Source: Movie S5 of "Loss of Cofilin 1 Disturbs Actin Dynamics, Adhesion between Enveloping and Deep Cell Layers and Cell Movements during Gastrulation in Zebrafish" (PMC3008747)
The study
The authors inject zebrafish embryos with antisense morpholinos against cofilin 1 (cfl1), an actin-filament severing/depolymerizing factor, and examine cell movements, cell contacts and cell protrusions during gastrulation.

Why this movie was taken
It is the control for the cell protrusion assay on prechordal plate cells. The wild-type embryo was injected with a standard morpholino (StdMO) that has no match to known zebrafish sequences, dechorionated and mounted in 0.8% low-melting agarose at the shield stage. Recordings were made at about 75-90% epiboly, aimed at the apparent margin of the involuting cells and viewed from the anterior side; anterior is to the left. Single panel, label-free DIC (grey) with a 40x water-immersion objective; no fluorescent marker. The stated timing is 15 s intervals for 15 min, but the file holds about 147 distinct frames, more than this predicts, so the true time per frame is unsure. No clock or scale bar is visible in the first and last frames.

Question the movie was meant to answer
What protrusions, if any, do prechordal plate cells form in a control embryo, where, and how many per cell?

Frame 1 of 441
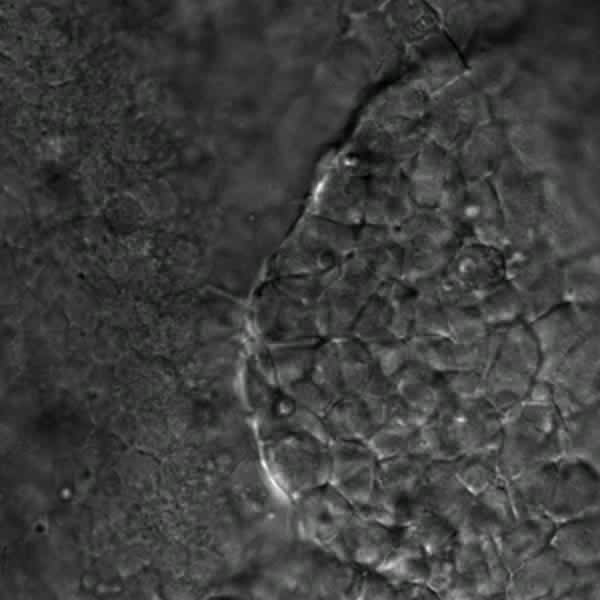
The prechordal plate, the anteriormost axial mesendoderm, is migrating as a cohesive group away from the germ ring toward the future head, between the overlying epiblast and the yolk cell beneath. In this tissue, other work shows that cells crawl with actin-driven lamellipodia and filopodia while E-cadherin keeps them together, and that blebs, pushed out by cytoplasmic pressure where membrane detaches from cortex, also occur. Cofilin severs and disassembles old filaments, recycling actin and limiting the cortical network, so its loss could alter both protrusion types. This control embryo, with cofilin intact, sets the baseline for protrusion type, site and number per cell.

At the start the plate is compact: polygonal cells abut along well-defined contacts with few obvious gaps, as expected of strong adhesion. Its front cells form a nearly continuous, smoothly curved margin facing the granular, cell-poor-looking region ahead, probably yolk cell surface near this focal plane. From the most advanced part of that margin, one thin, straight process reaches anteriorly, with fainter streaks beside it; these are probably filopodia, though a single frame cannot exclude retraction fibres or a fold. No clear rounded bleb bulges from the front. Inside the group, tight packing hides most protrusions, and DIC reveals shape, not actin, so the coming frames must show which structures are dynamic.

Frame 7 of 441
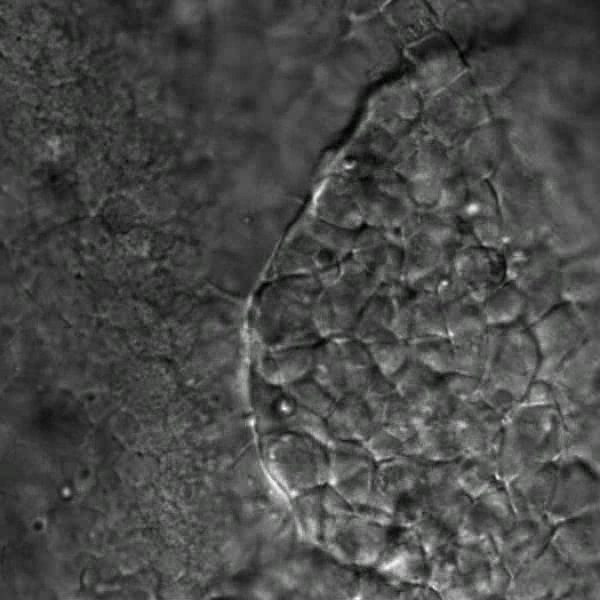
The front cells are extending thin processes anteriorly without yet moving the tissue forward: the margin holds its position. A new fine, straight process now slants out from the margin beside the large rounded front cell. It was not visible at the start, appeared early in the interval and has persisted, while a short spike has become visible on the opposite flank of the front. The first process at the foremost point is still there, with its base in place. Appearance ahead of a stationary margin favours filopodia, probably pushed out by polymerizing actin bundles, over retraction fibres, which form when an edge withdraws. Slightly sharper focus could have revealed some of them.

Just behind the margin, one cell now shows a smooth, rounded contour facing the neighbouring space. This could be a bleb or blunt protrusion, but the same focus change could produce it. Neighbours elsewhere keep their contacts, so protrusive activity so far has not loosened the group's cohesion.

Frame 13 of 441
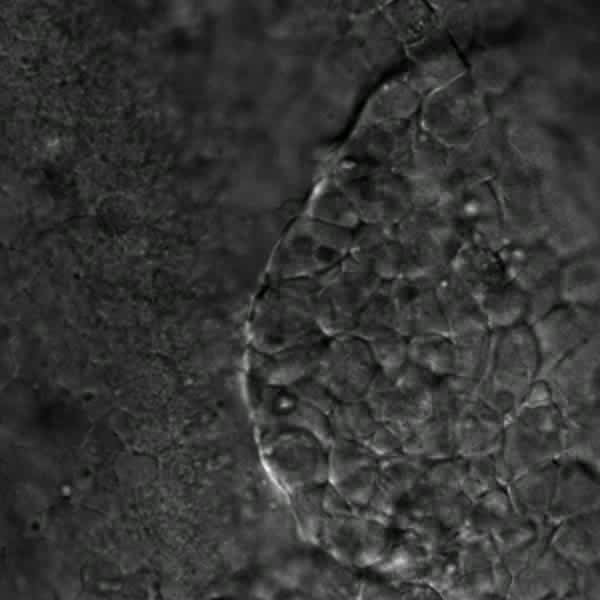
The front cells no longer show the long, fine processes they had extended, while the margin itself has not advanced or withdrawn. The process at the foremost point and the slanting one beside the large rounded cell fade first. A short spike near the latter's base and streaks farther along the same flank are visible briefly, then they too are lost. This fits short-lived filopodia whose actin bundles disassemble or are pulled back, a turnover to which cofilin could contribute. However, the focal plane shifts over the same interval, exposing different cell outlines inside the group, so some processes may simply have left the plane and their lifetimes cannot be read here.

The rounded contour just behind the margin blurs with that shift, which weakens the earlier suggestion of a bleb; it is more likely a cell's ordinary curved surface. No clear bleb bulges from the front. Interior cells remain closely packed, so the plate still looks cohesive, and their apparent reshaping is mostly optical sectioning.

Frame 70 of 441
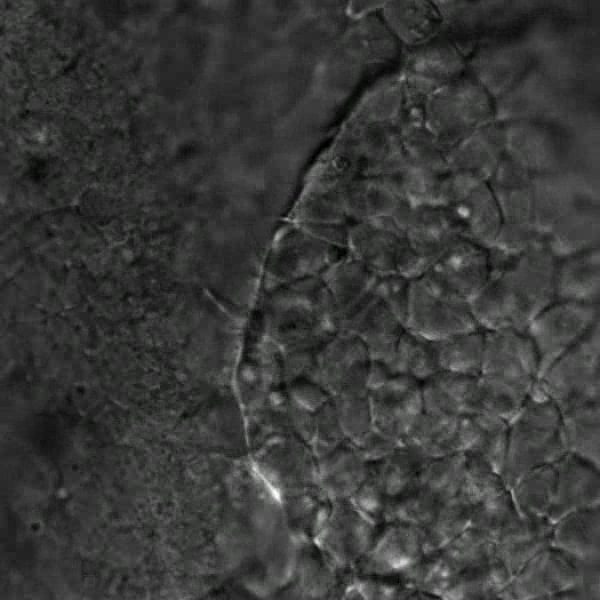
The front cells resume making thin, filopodium-like processes at staggered sites and times. A short spike just above the foremost region comes first and is soon lost. A longer, straight process then stands on the upper flank for about three distinct images. A fine process on the lower flank persists much longer, to the end of the interval, while near the foremost region a process appears late and tilts into a slanting one with a small kink. Such differing persistence fits independent cycles of actin-bundle assembly and retraction, although focus still limits lifetime estimates.

On the upper flank, one front cell also swells outward with a smooth, rounded edge for about three images and is flat again by the end. This could be a broad bleb, but its width is close to that of a cell, so brief rounding of the cell body is as likely. The smooth lobe beside the lower margin is blurred and near cell size, so it is more probably an out-of-focus cell.

The margin edges anteriorly by only a fraction of a cell diameter, while most contacts deeper in the plate hardly move. Yolk landmarks shift anteriorly at least as far as the margin, so the front cells may be spreading forward but have not gained ground on the yolk. Interior cells stay packed.

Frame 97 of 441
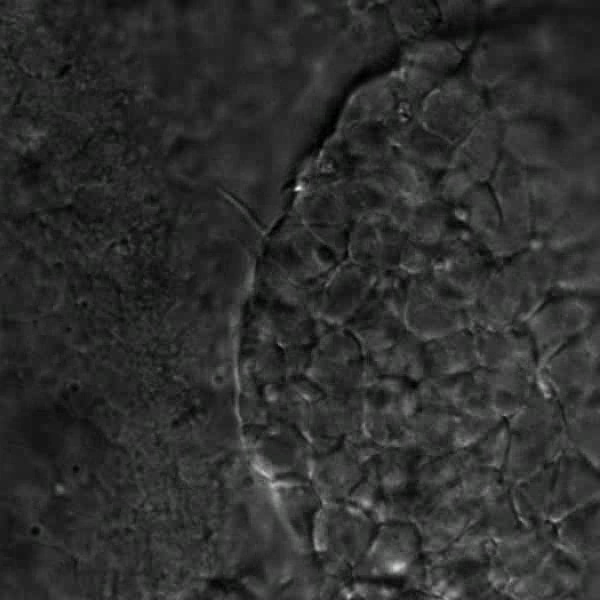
The front cells keep cycling filopodium-like processes, and a new site on the upper flank now dominates. The kinked process near the foremost region becomes steeper and shorter, stays for most of the interval, then is no longer distinct. Meanwhile, a faint spike farther along the flank strengthens into a process about one cell diameter long. Its tip swings from lying nearly along the flank to pointing more anteriorly while its base stays at the margin. Growth and pivoting with an anchored base favour an active, probably actin-bundle-supported filopodium over a fold or retraction fibre. The swing may reflect exploratory movement, or the base being carried by its cell.

The flank near this base bulges slightly anteriorly, but the foremost margin hardly moves, so advance remains local. Each active site shows roughly one process, though DIC hides out-of-plane ones. Interior cells remain packed. The lower lobe fades as a sharper cell boundary appears there, supporting an out-of-focus cell rather than a bleb.

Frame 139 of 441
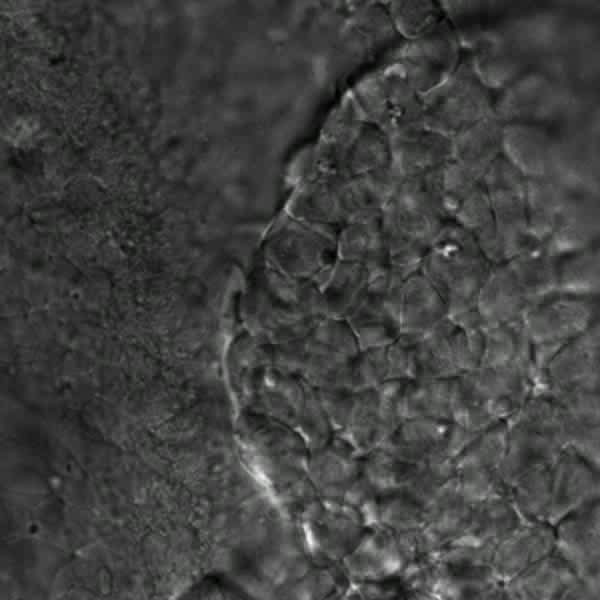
The front cells broaden their protrusive repertoire: filopodium-like processes keep turning over, and the first convincing bleb candidate appears. The long upper-flank process thins and disappears while another, curved process forms farther along that flank. This too is lost, leaving a short pointed projection near its base, then a smooth, rounded lobe that later looks broader and flatter against the margin. Its rapid appearance fits a bleb pushed out by cytoplasmic pressure where membrane has detached from cortex, but a blunt actin-driven protrusion remains possible without an actin marker.

On the lower flank, several fine processes briefly fan out from one spot, then dwindle to faint streaks. This revises my earlier count of roughly one process per active site, although they may belong to more than one cell. Near the foremost region, a short spike gives way to a broader flap, possibly a small lamellipodium seen edge-on. The margin there edges slightly anteriorly, but yolk landmarks shift too, so true advance is small. Interior cells stay packed.

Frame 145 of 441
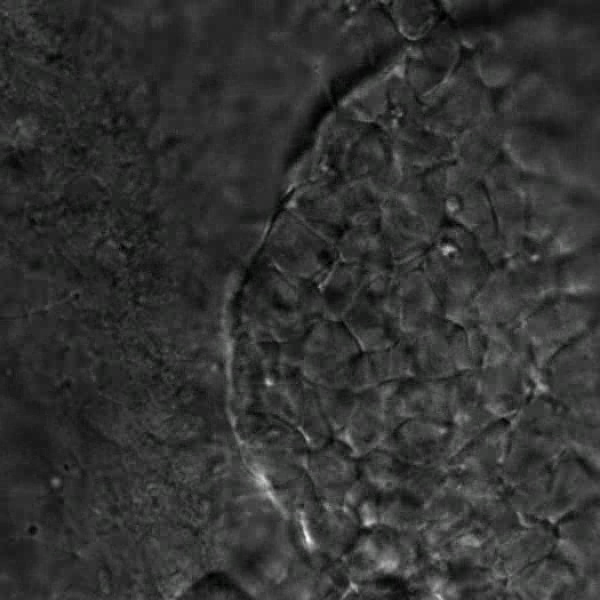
The front cell on the upper flank takes its rounded lobe back: the lobe flattens step by step against the margin, and by the end a nearly smooth edge replaces it. Flattening at a fixed site fits bleb retraction, in which other cells rebuild an actomyosin cortex under the detached membrane and pull it back. The polygonal cell next to it stays recognizable throughout, and the interior outlines change no more than usual, so a focal shift alone does not easily explain the loss. Smooth, spherical growth followed by retraction at one site makes this the best bleb in the movie so far, although DIC cannot show that the membrane left its cortex.

Near the foremost region, the broad flap also becomes continuous with the margin, leaving a smooth pale band. The flap may have spread along the edge or been reabsorbed. Faint streaks still radiate from the lower flank and one lies beside the upper flank, so some fine processes probably outlast the broader ones. No new process of clear outline appears, and the front holds its position while neighbours stay packed, consistent with protrusions changing shape without producing net advance here.

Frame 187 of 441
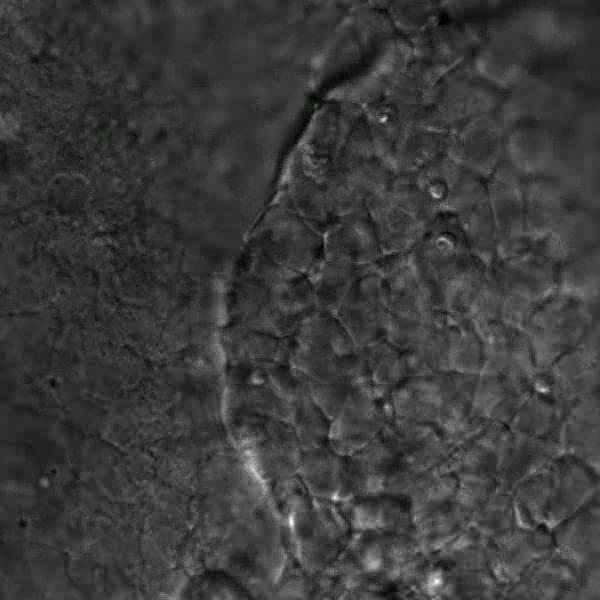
The front cells use both protrusion forms again, with a new rounded swelling on the upper flank and a filopodium-like process near the foremost region. The swelling arises at the site where the lobe had just been withdrawn. It is smooth and broader than that lobe, has a fine process beside it at first, and then sinks gradually into a pale rim. A second bleb from the same cell would explain this, but its breadth also allows a blunt lamellipodial protrusion or local rounding of the cell, and interior outlines nearby change slowly over the same time.

Just above the foremost region, a small blunt step appears first. A fine process then projects anteriorly from it, stays for about six distinct images while its angle swings back and forth, and is faint by the end, although the pale step remains. This order fits actin bundles growing from a broader, possibly lamellipodial edge and then disassembling or retracting. The faint streak beside the upper flank fades during the interval.

The margin lies slightly farther anterior, but yolk landmarks shift at least as much, so no true advance is shown. Behind it, contacts change orientation and length without opening gaps. Some neighbours may be reshaping while adherent, although focus drift probably contributes.

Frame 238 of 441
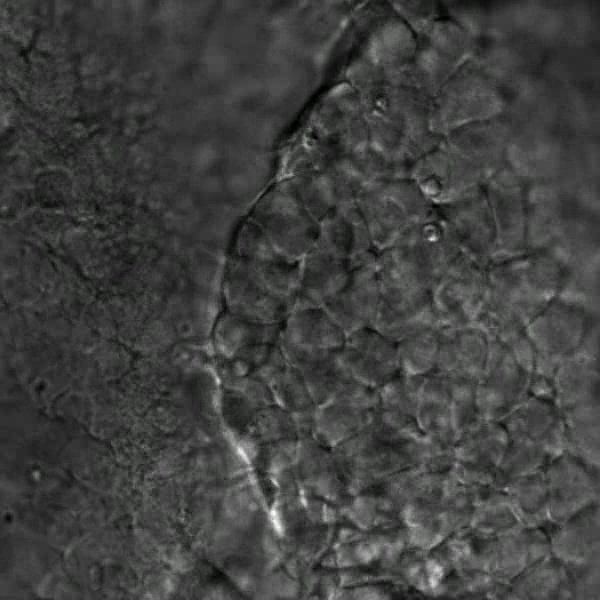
The front cells keep making fine processes at two places, the foremost region and the lower flank. At the foremost region, a thin, straight process points anteriorly for much of the interval with its base in place, joined for a few images by a parallel one just below. On the lower flank, a curved process lengthens into a slender, slanting one more than a cell diameter long, then is lost. By the end, at least two fine streaks lie close together near that stretch of margin. Protrusions therefore recur from small areas but differ in persistence, which probably reflects separate cycles of actin-bundle assembly in one or a few neighbouring cells, though DIC cannot assign them to individual cells.

Late in the interval, a short, knobby projection becomes distinct at the foremost region, ahead of a smoothly rounded front cell. It could be a new blunt protrusion or a small bleb, but a round, granule-like body already lay just ahead of the margin there and may contribute to its shape.

The slight anterior shift of the margin is matched or exceeded by yolk landmarks, so again no clear advance is shown. Many interior cells look rounder or more sharply polygonal as the focal plane changes, yet they remain closely apposed: protrusive cycling continues without visible loss of cohesion.

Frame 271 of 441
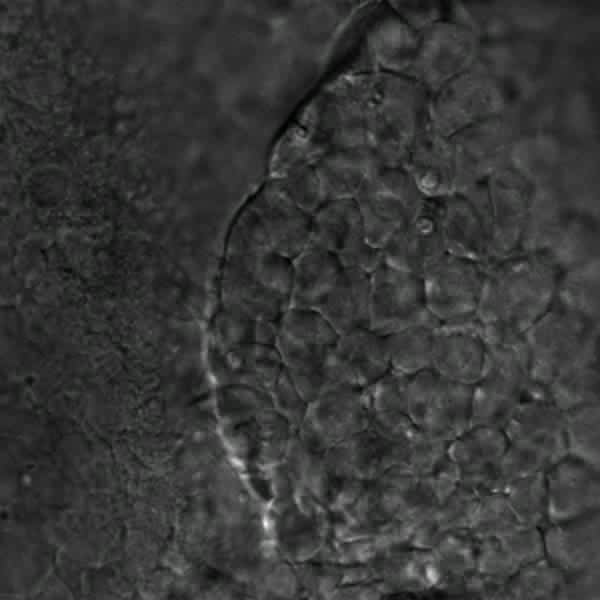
The front cells go through another round of filopodium-like protrusion, and the foremost site now looks less like a bleb. Its knobby projection becomes forked, then resolves into a slender, straight process before disappearing, leaving a smooth margin. That sequence favours an actin-bundle-supported protrusion over the small bleb I considered earlier, though focus may have contributed to the change in shape.

Around the time that process is straightest, fine spikes also appear just above it and on the upper flank, where one is still visible slightly later at a steeper slant. The paired lower-flank streaks fade, and faint ones briefly reappear nearby. By the end, a small spike lies at the front and a short, dark process projects just below it, so new sites probably become active as old ones quieten.

The smoother front could reflect front cells filling the notch between them, or a different optical section. Yolk landmarks shift anteriorly at least as much as the margin, so net advance remains unproven. Interior cells remain closely apposed.

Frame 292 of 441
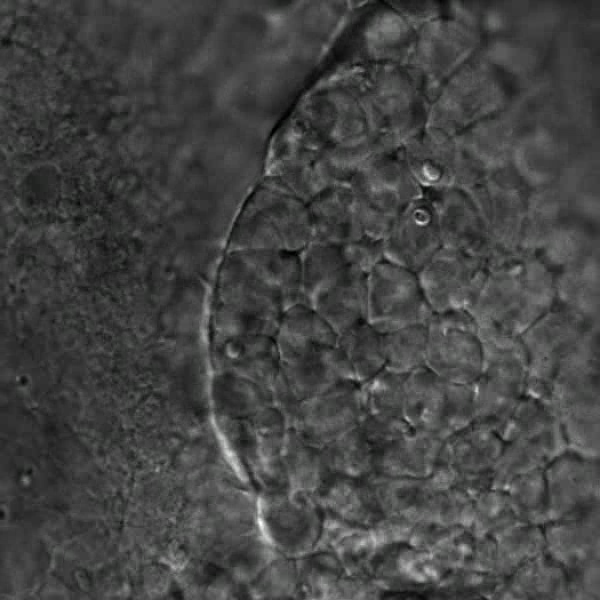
The front cells quieten: most fine processes are lost and the margin becomes a smooth, almost unbroken arc. The short, dark process below the foremost region is among the last to go: it becomes a blunter, blurred stub that stays for most of the interval before fading, while the small spike at the front shrinks away. Actin-bundle disassembly or retraction probably contributes, but the blurring shows that the process also left the focal plane, so a true pause in protrusion is not established. By the end a small spike stands just above the foremost region and a fainter one projects from the lower flank, so protrusion has not stopped altogether.

At that flank, a rounded cell comes into sharp outline beside a notch in the margin. Its full cell size supports the earlier reading of an out-of-focus cell rather than a bleb, and no convincing bleb appears elsewhere.

A straight contact between two front cells also becomes distinct, which could reflect tension along their junction or simply a new optical section. Yolk landmarks move anteriorly at least as much as the margin, so the plate shows no clear advance, and its cells stay closely apposed.

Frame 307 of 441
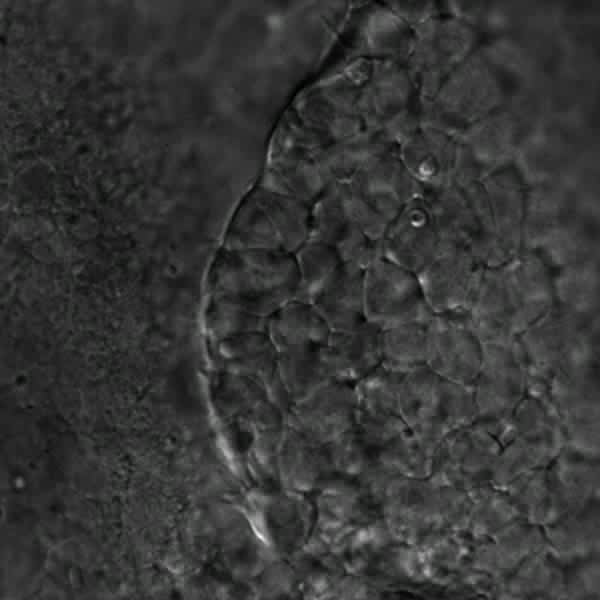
The rounded cell at the lower flank becomes strongly protrusive, so this is a front cell with its own activity rather than just an out-of-focus body. The process at the notch beside it lengthens first, then several fine processes splay anteriorly from the cell's leading side. Their shared base widens into a pale, tapering sheet, and by the end the cell looks pointed rather than round at its front. A sheet bearing spikes fits a small lamellipodium with filopodia, probably built by branched and bundled actin, and argues against a bleb, which should be smooth and rounded. Several fine processes can therefore arise at one site, probably from this one cell, though the notch process may belong to its neighbour.

Elsewhere, a thin spike appears briefly near the straight contact between front cells, then is lost, and faint streaks appear on the far upper flank. Focus shifts late, so retraction is uncertain. The margin does not outpace the yolk landmarks, and cells stay packed: vigorous protrusion here brings no visible advance.

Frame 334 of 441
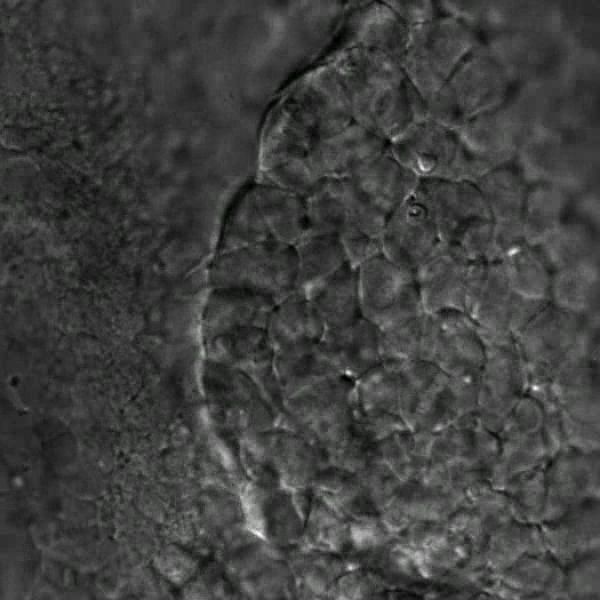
The rounded lower-flank cell replaces its fan of fine processes with one dominant projection at a time. A tapering process near the notch, at the upper end of the cell's pale leading sheet, reaches anteriorly in the first half of the interval and is lost. A second, stouter one then extends from nearly the same place before it too becomes indistinct, while the sheet persists as a broader, blunter edge. This supports the earlier lamellipodium-with-filopodia reading: bundled spikes probably turn over and regrow from a branched actin network that outlasts them, although the first projection may belong to the cell across the notch, and drifting focus may hide fine tips.

From the middle of the interval, front cells just above the foremost region become active too. Fine spikes appear in succession along a short stretch of margin near cell-cell contacts, and one still slants anteriorly at the end. They could be separate filopodia or one being repositioned.

On the upper flank, a front cell rounds outward and the notch beside its neighbour sharpens. This cell-scale bulge keeps a continuous edge, so local spreading or a new optical section is likelier than a bleb. The small anterior shift of the margin does not clearly exceed that of the yolk landmarks, and interior cells stay packed.

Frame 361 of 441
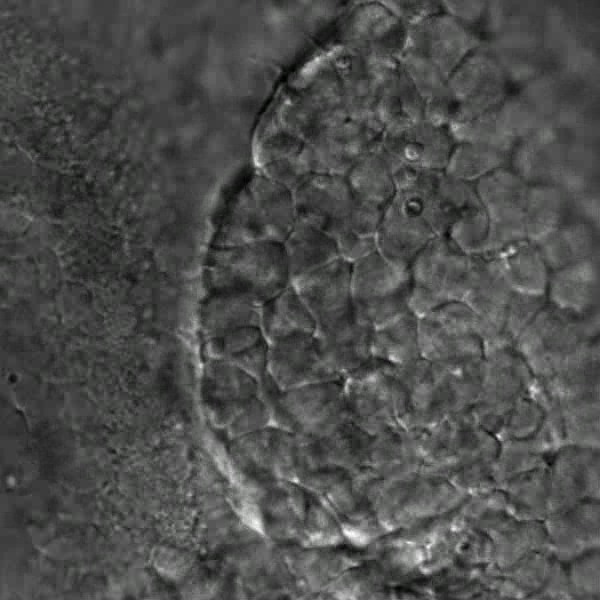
The front cells pass through a broad wave of protrusion that ends with activity concentrated on the upper flank. Around the middle of the interval, fine processes stand at several sites at once: on the front cell above the straight contact, low on the front, and as a small fan on the lower flank beside the rounded cell. Most of these then shorten or vanish. Meanwhile, several fine processes emerge at spaced positions along the upper flank, which began nearly bare, so they are probably independent filopodia, perhaps on more than one cell. Activity at many sites together argues that several front cells can protrude at the same time.

A small, dark, round body just inside the upper-flank edge becomes distinct and is then lost; a vesicle or granule is likelier than a bleb, since it does not bulge from the margin. Low on the front, a small loop-like projection is seen briefly, too small and short-lived to classify.

The slanting process above the foremost region is lost, and a broader pale rim fronts the cells there. The rounded lower-flank cell keeps its pale sheet, now more continuous with the neighbouring edge as the notch fades. Both would fit low lamellipodial spreading, but sharper contacts inside the plate reveal a focus change that could widen the rim too. The margin does not clearly outpace the yolk landmarks, and cells stay closely apposed.

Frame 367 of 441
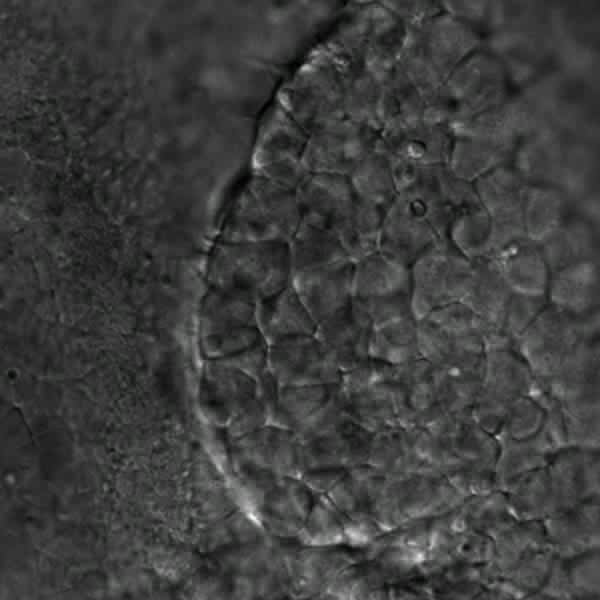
The front cells keep redistributing their filopodium-like protrusions over this short interval. On the upper flank, the several spaced processes give way to one longer, clearer process projecting anteriorly, with a fainter streak converging on its base. Selective lengthening of one actin bundle while others disassemble would explain this, though some may have left the focal plane. Just above the foremost region, short paired spikes become distinct midway through the interval beside the straight contact between front cells and remain at the end. Protrusion has now recurred near this junction, so front cells probably protrude from their free edges while still adhering to their neighbours.

The short spikes lower on the front fade, leaving a smoother rim, and the lower-flank cell's pale sheet looks narrower. Partial lamellipodial retraction is possible, but interior contacts change outline at the same time, so refocusing may account for much of it. The margin makes no clear advance, the cells stay closely apposed, and no convincing bleb appears.

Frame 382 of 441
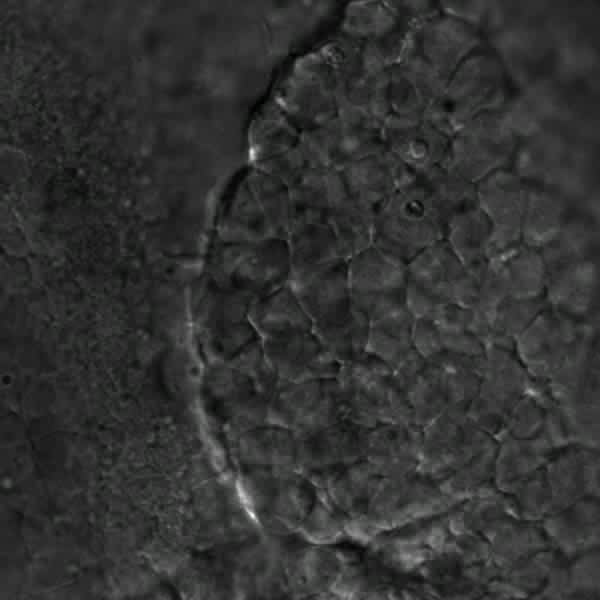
The front cells near the straight contact build their recurring short spikes into one longer filopodium-like process. The paired spikes are succeeded by a single straight process that lengthens anteriorly around the middle of the interval, then stays extended to the end with its base at the margin. Growth followed by persistence fits actin-bundle elongation and then a stable phase. The base lies slightly below the original pair, so this may be a new process rather than one of them extended.

On the upper flank, the clear process gives way briefly to several fine streaks, then to a steeper spike, leaving only a faint line by the end. Repositioning, replacement and loss of focus are all possible.

The lower-flank cell's pale sheet narrows to a thin rim, consistent with partial lamellipodial retraction, but interior contacts also fade as the focal plane shifts. The margin does not outpace the yolk landmarks, no convincing bleb appears, and cells remain closely apposed.

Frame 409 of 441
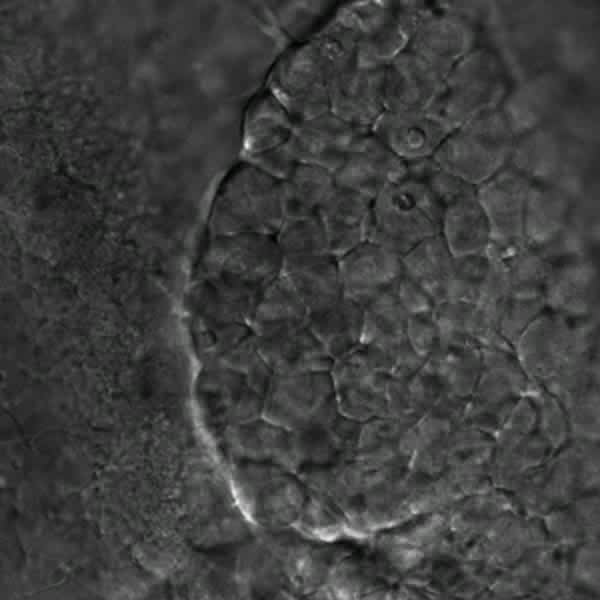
The front cells retire the long process near the straight contact and start a shorter one lower, at the foremost region. The long process persists briefly, then is lost within the first third of the interval, so the stable phase I described was short. A spike then appears below its old base, stays through several views and ends as a short stub with a faint slanting streak just above. Loss at one site and growth at another fits local actin-bundle disassembly and renewed assembly, with no need for one process to slide along the edge.

On the upper flank, the faint line is replaced by a clearer process of two converging streaks, probably paired filopodia or a fork. The lower-flank edge changes from lumpy, with fine streaks, to a smooth rim, consistent with protrusions being reabsorbed. Refocusing, which also sharpens interior contacts, may contribute.

The margin shifts slightly anteriorly, but so do yolk landmarks, so advance remains unproven. Cells stay closely apposed, and no convincing bleb appears.

